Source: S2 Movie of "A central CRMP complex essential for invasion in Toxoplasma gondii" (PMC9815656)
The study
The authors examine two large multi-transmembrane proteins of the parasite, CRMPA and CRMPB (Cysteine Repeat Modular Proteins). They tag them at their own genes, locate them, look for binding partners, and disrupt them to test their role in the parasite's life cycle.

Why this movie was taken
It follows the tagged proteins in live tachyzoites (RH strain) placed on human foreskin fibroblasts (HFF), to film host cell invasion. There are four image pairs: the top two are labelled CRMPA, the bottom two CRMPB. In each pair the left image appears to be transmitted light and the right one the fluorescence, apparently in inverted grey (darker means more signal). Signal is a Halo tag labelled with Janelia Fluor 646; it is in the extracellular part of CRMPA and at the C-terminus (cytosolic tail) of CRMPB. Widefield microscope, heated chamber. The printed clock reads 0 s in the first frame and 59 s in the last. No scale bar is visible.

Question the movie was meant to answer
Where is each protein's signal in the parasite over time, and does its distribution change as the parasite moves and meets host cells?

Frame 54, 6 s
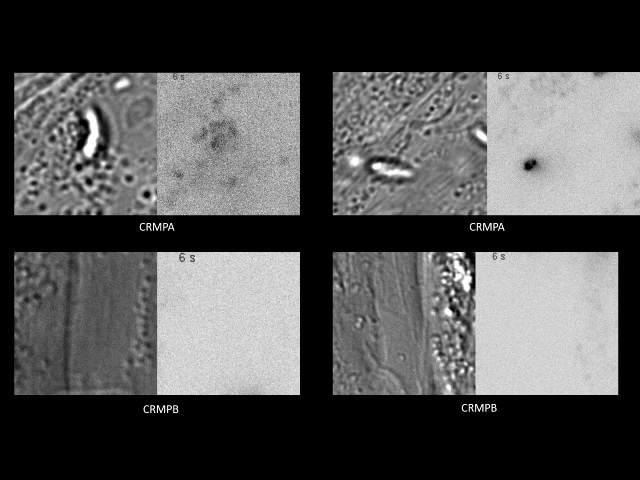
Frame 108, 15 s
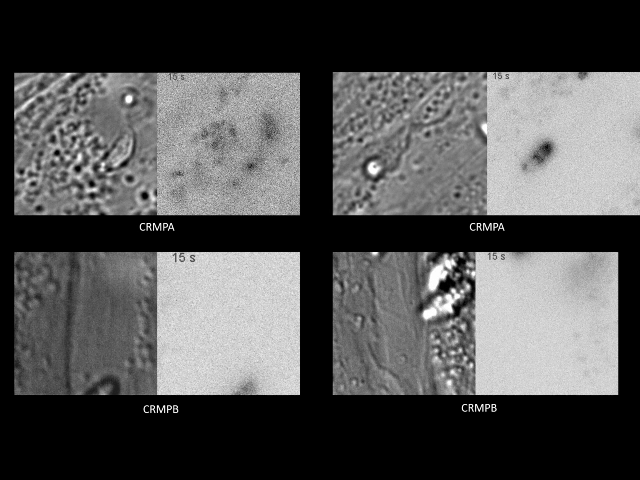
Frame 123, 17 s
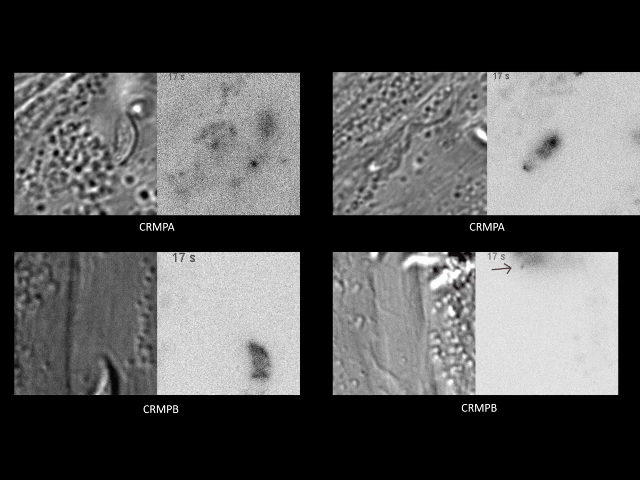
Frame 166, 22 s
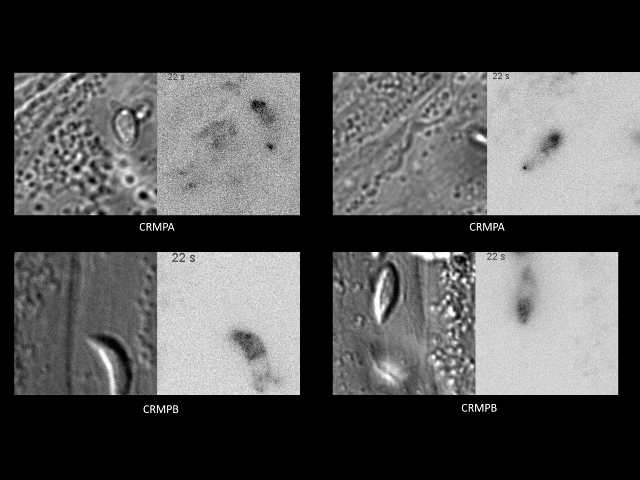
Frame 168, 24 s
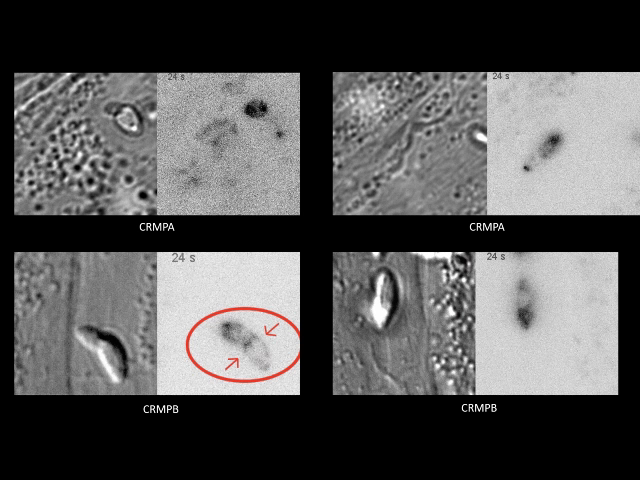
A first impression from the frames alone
The lasting CRMPA dot lies about where the leading CRMPA focus stopped before entry. Judged by eye, the strong leading focus at 4-11 s hardly moves while the body catches up. The sharp dot that persists from 17 s lies at almost the same host position, with the rest of the label extending away from it. The dot could therefore be apical CRMPA deposited where the tip first gripped the host, rather than rear material as in the first parasite. This weakens the summary's statement that such a dot is not a tip pool left when entry starts, at least for this parasite. The rear also ends at the entry site, so both origins fit. A weak rear spot was present at 0-4 s.

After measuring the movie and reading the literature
Lasting entry-site dot probably comes from rear
In one filmed Toxoplasma parasite, a bright dot of the protein CRMPA ends up where the tip first gripped the host cell, but the spot there is faint halfway through entry and brightens as the tail slides in, so it more likely comes from the tail, or was swept to it, than from a deposit left by the tip.

What could not be tested comes first: the rear spot cannot be followed continuously to the entry site, because the rear is out of focus from about 4 to 15 s and frames are 2.2 s apart, and nothing in the movie marks where the dot's molecules came from. What follows concerns one parasite.

A tachyzoite enters tip first through a junction held at the host surface, so its rear finishes where its tip first gripped. The first reader noticed that a lasting CRMPA dot lies where the leading focus had paused and suggested that the tip had deposited it.

The coincidence is real: (39,94) at 6-8 s against (38,94) at 19 s, 1-6 pixels apart depending on the landmarks used. It cannot separate the two origins.

Timing helps. At 15 s the front label has left while the rear is still outside, and the spot at the site is faint: contrast 35.5, then 66.8 and 121.2 at 17 and 19 s. Meanwhile the end-on rear seen in transmitted light shrinks from 79 to 26 to 5 pixels on that spot. A tip deposit should already have been bright. A compact spot was on the trailing end at 0-4 s, and the dot later keeps its distance from the main label. In the other CRMPA parasite a spot also travels with the rear, making rear spots 2 of 2.

Against this, the dot is unsteady: later values span 1469 to 2595, so the 15 s spot is 37% of the median but 57% of the minimum, and only that point is clearly low. Background focus looks unchanged at 15 s and does flag the defocus at 30 s, but it missed the dip at 22 s, and a 2-pixel blur would be enough to mimic the effect. By eye neither CRMPB parasite leaves an isolated dot, yet my automatic measure does not cleanly confirm it. S1 has no entry event.

The paper already reports basal CRMPs before and after entry, trails of Halo-CRMPA, and dots arrowed as putative invasion sites in Fig 2D and S4D, and suggests exclusion at the junction. S2, S3 and S6 add no time course. A related paper finds that the apical CRMP dot disappears when the junction forms, fate unknown; rearward transport and shedding is described for MIC2.

I put rear or rearward-swept label as the main source at about 75%, a tip deposit as the main source at about 12%, and a focus effect at about 10%. The observation stands; the deposit reading is permitted in part but not supported, so it does not overturn the summary. What is new is one parasite's timing.

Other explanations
1. Apical CRMPA left at first grip as the main source: about 12%. For: coincidence within 1-6 px and a spot already at the site at 15 s (37% of later median, 57% of the minimum). Against: a fixed deposit should keep its later brightness once the front leaves, and it is lower by 5.5 SD; rear label existed beforehand.
2. Label held outside the tight junction and closing into the dot: overlaps the main explanation, since the junction closes on the rear, and cannot be told from it here; it is the paper's own suggestion. Against a stationary pool growing all along: the site dims from 13 to 15 s.
3. Constant dot coming into focus between 15 and 19 s: about 10%. See the focus control and its weaknesses.
4. Fixed host speck: rejected; nothing above background there at 0-2 s.
Remaining few per cent: others, for example display scaling.

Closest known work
Nearest: PMC9815656 (source, opened): the same entry-site/basal dot. Left as new: only the single-parasite timing, n = 1.
PMC9670195 (opened): in fixed cells the CRMPa/b apical dot vanishes as soon as the moving junction forms, fate unknown; same proteins and stage, but other tags, no live imaging of this event, and no entry-site deposit in the passages read.
PMC2858701 (opened): MIC2 secreted apically, moved to the posterior pole and shed by proteolysis; same kind of transport, other protein.
PMC10690463 (opened by keyword only): no match. CLAMP posterior foci are known to me only as quoted in the authors' reply.

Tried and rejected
Registration to one reference: landmarks disagree by several px, so no sub-micrometre offset is claimed. Dot motion in the host frame after entry: suggestive only, for the same reason. Lobe brightness at 6-11 s as the deposit's starting amount: saturated and overlapped by the body. Automatic detached-spot measure on all four panels: ratio to main label 2.69 for this parasite, 0.84 for the other CRMPA, 0.58 and 0.64 for CRMPB; it barely separates the second CRMPA parasite from CRMPB, so the CRMPB absence rests on eye alone. Predicting dot flux from focus proxies: no significant correlation, so they cannot be used to correct the 15 s value. My earlier '12-33%' compared with 19 s, the brightest point, and overstated the contrast; replaced by 37% of the median and 57% of the minimum. Sister CRMPA spot around 22 s: low contrast, tracked only qualitatively.

